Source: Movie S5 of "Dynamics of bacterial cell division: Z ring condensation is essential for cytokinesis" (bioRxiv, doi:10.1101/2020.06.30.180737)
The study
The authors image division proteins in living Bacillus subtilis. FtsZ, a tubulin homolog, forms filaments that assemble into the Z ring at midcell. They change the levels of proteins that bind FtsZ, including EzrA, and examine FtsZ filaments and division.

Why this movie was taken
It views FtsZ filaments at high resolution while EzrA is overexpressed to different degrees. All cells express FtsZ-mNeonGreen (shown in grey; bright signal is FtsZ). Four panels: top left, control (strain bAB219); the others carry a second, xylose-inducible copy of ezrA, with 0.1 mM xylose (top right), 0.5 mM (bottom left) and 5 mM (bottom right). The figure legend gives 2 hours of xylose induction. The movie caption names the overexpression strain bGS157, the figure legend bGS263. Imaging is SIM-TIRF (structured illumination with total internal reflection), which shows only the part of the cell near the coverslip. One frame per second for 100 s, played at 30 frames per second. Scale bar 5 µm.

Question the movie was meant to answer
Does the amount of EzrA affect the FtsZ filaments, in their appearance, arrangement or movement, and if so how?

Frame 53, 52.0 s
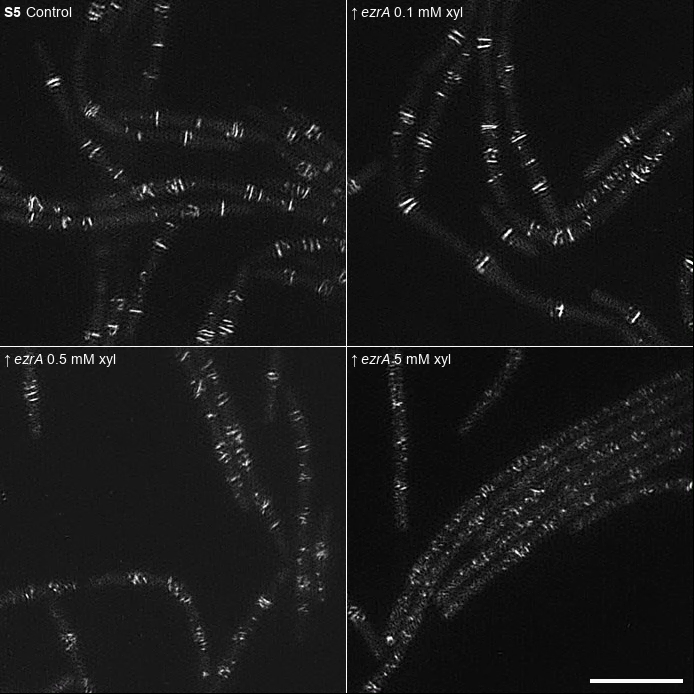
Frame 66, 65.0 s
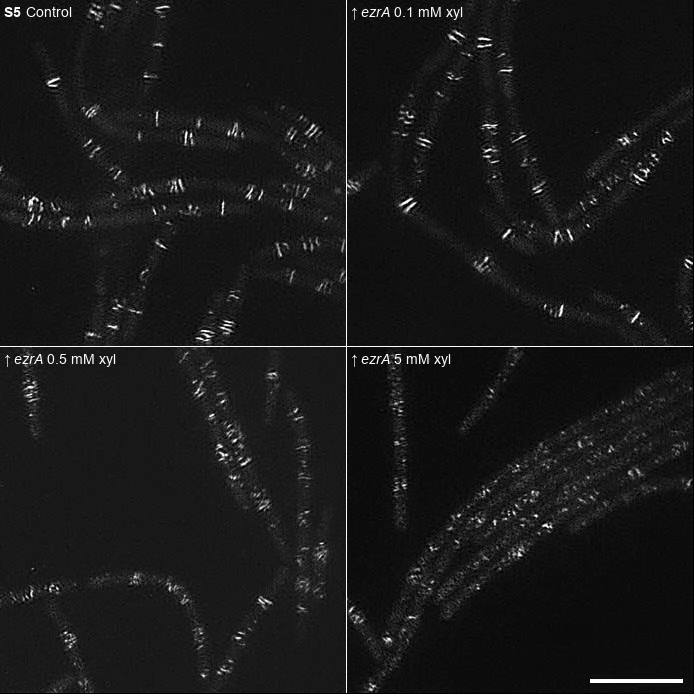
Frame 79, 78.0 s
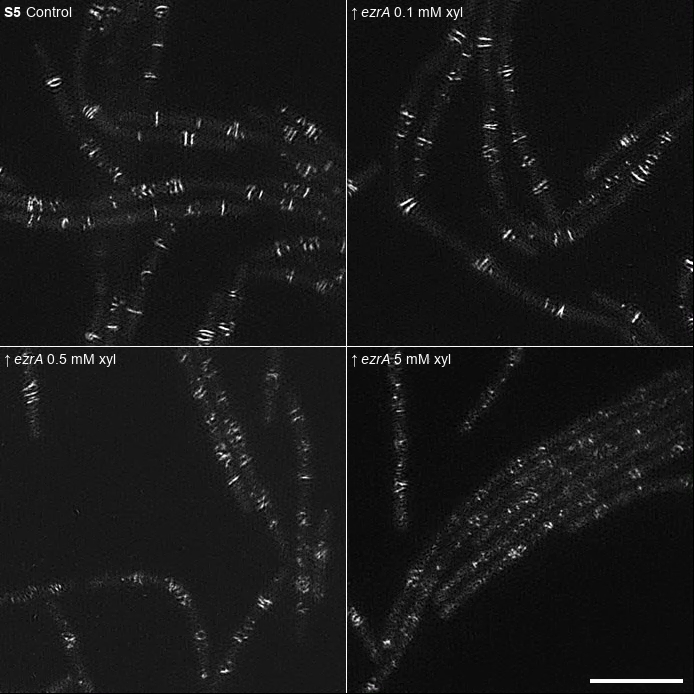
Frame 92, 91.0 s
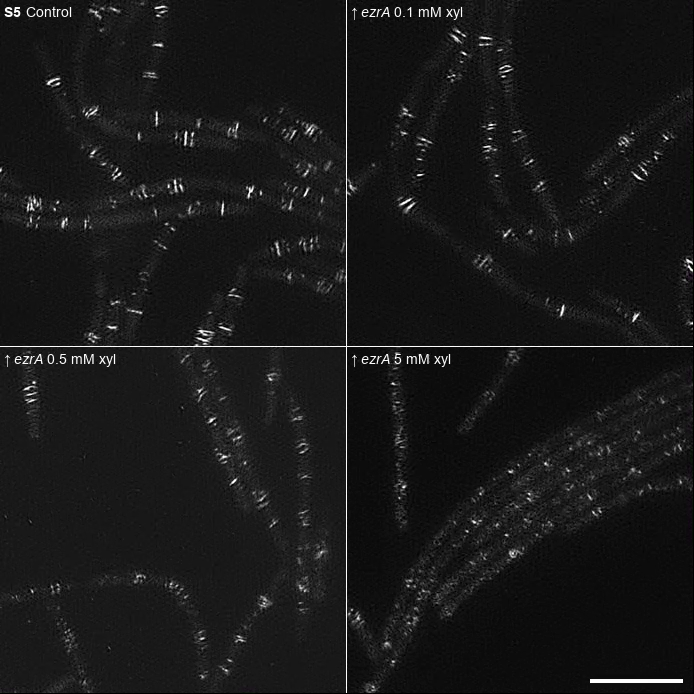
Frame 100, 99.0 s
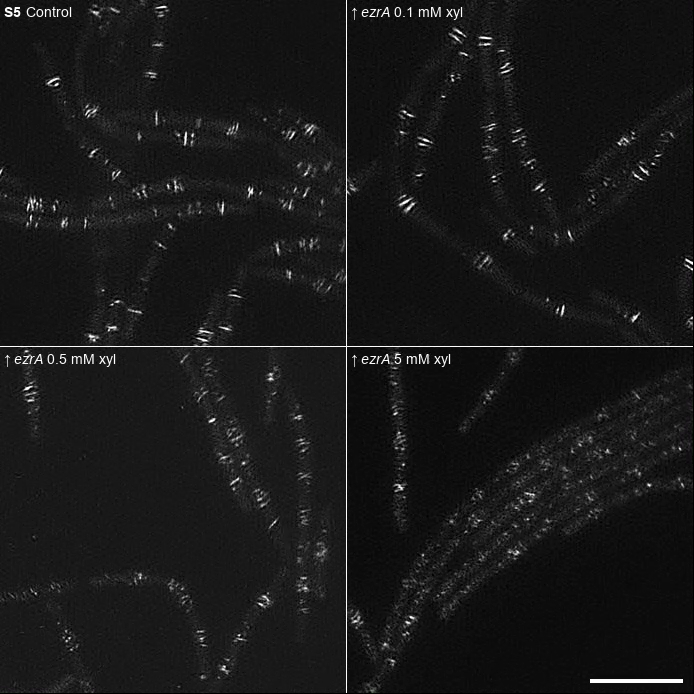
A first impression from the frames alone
One FtsZ band fragments within seconds while its neighbours stay intact, and does not recover. Seen: this band is a crisp set of parallel strokes at about 36-53 s. By 56-59 s it is short pieces spread over a wider patch. It partly regathers into small strokes (about 70-84 s) and ends as a dim, speckled patch about one cell width across (87-99 s). The bands on either side stay sharp at 59 s, so whole-field focus loss does not explain the break-up. Known: FtsZ leaves the ring at the end of division, and treadmilling filaments turn over quickly. Inference: lateral cohesion may fail suddenly in a whole ring, or a ring may be disassembling after septum closure. A local tilt away from the coverslip remains possible. The notes called this fluctuating membership, but the speed and lack of recovery look more like a discrete event.

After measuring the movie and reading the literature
Fading division band, probably its cell lifting
One bacterial division band seems to shatter and fade for good, but its whole cell and touching cells slowly dim by about the same factor, so the lasting loss is probably that patch moving slightly out of the thin lit layer, while the brief break is like those seen in control cells.

Two tests come first because they limit everything. Height above the coverslip and closure of the septum cannot be measured in this movie, so the cause is inferred. And after the slow trend is removed, band and cell-body signals hardly fluctuate together (0.25 and 0.06), so they share the slow fall only.

The FtsZ band one cell along from the bend in the 0.1 mM panel does break at one moment. Until about frame 56 one strong stroke crosses the cell; then a gap opens and short pieces appear (frames 58-67), and the longest stroke drops from about 17 to 8 px. Static strokes dimmed and given noise produce 1 false break in 49, so the break is real.

The rest does not hold. The fading is a steady decline to 0.44: a line fits far better than a step, and only 0.08 of the signal goes across the break. Stroke length returns by frames 71-80, dips once more, and is full at the end, though dim. The patch does not widen along the cell.

The first reader's refuting test was a fall of diffuse FtsZ signal at the site. It falls: the band to 0.46-0.48 and its cell body to 0.51-0.58 by median, under four background choices, while the bend body keeps 0.94-1.13. Neighbouring touching cells also halve, and the region slides sideways. Disassembly into a free pool should not halve the body. Movement of these cells out of the lit layer, or a local excitation or focus loss, fits best (about 70%). Against it: the body profile hardly narrows, and only 6 of the 10 bands that faded below 0.6 in this panel lie in clearly dimmed surroundings. Loss of FtsZ across these cells stays possible (12%).

Ordinary filament turnover probably made the gap (80%; filaments were not tracked). In this one movie 9 of 24 control bands broke and all 9 regained length; at 0.1 mM 10 of 25 broke and 8 regained it; at 0.5 mM 8 of 15 and 6. These small numbers, one field per condition, show no clear EzrA effect at 0.1 mM and cannot exclude one at 0.5 mM.

The paper parts read, including Figs 1-4 and S4, do not show this event. The nearest paper opened, PMC8079713, covers FtsZ turnover and TIRF's thin slice. Nothing biological is left as new; the remaining point is practical: correct band brightness for local body signal in this panel and at 0.5 mM, where 7 of 7 faded bands lie in dimmed surroundings.

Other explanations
1) Whole-ring collapse of cohesion: about 5%. For: a real gap in 1 band. Against: length regained, 9 of 24 controls break too, signal loss is linear not stepped.
2) Ring disassembly after septum closure: about 5%. For: known biology. Against: body signal should hold or rise, it halves. Untested: septum.
3) FtsZ loss or lysis in these cells: about 12%. For: abrupt start along the chain at a likely cell boundary (inferred; not labelled); weak body narrowing. Against: several touching cells dim together.
4) Photobleaching as main cause: about 3%. Against: bend body 0.94-1.13 (median); control diffuse median 0.99.
5) SIM reconstruction noise: may add speckle in frames 88-100 (inferred); not the gap at frame 58, when peak was still 215-230 grey levels.
6) EzrA effect: about 5%. Break rate 10 of 25 against 9 of 24 in control. Against this dismissal: 8 of 15 at 0.5 mM is higher (small numbers), 2 of 10 at 0.1 mM and 2 of 8 at 0.5 mM did not regain length within 30 s against 0 of 9 in control, and band loss below 0.6 is 10 of 25 against 0 of 24, though confounded by diffuse dimming. One field per condition.

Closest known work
Nearest: PMC8079713 (opened at search terms): B. subtilis FtsZ filaments treadmill, collide, aggregate and condense; TIRF shows only a thin slice and partial snapshots. Same: filament turnover and the TIRF limit. Differs: vertical cells, no ring collapse claimed. Left as new: nothing biological; only a caution for this movie, that local body dimming must be corrected.
PMC11473364 (opened at search terms): misaligned treadmilling filaments dissolve and are replaced; mature rings are small patches. Differs: model and in vitro.
PMC7078482 (opened at search terms): Min-dependent loss of polar rings after septation at 2 min intervals. Differs: slower, polar, FtsZ recycled.
Not opened, abstracts only: PMC4113482 (EzrA as inhibitor), PMC4285862 (TIRF guide).

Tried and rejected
First crop misplaced, redone. Clipped bright signal exaggerates loss (0.12 of start against 0.44 total), so totals were used. The excess of bands losing over 75% bright signal (8 of 25 at 0.1 mM, 0 of 24 control) is confounded by diffuse dimming, not fully explained by it (6 of 10). Detrended correlation did not support frame-by-frame coupling. Lateral narrowing inconclusive. Sideways shift was unreliable for one larger block (-5.05 then 0.5 px). In the 5 mM panel 0 of 4 lost bands had diffuse dimming (r = -0.44), so lift-off is not extended there; at 0.5 mM 7 of 7 did. The detector counts one event per band, finds the target (frame 58), and does not fire on the bend band; windows may include adjacent filaments.

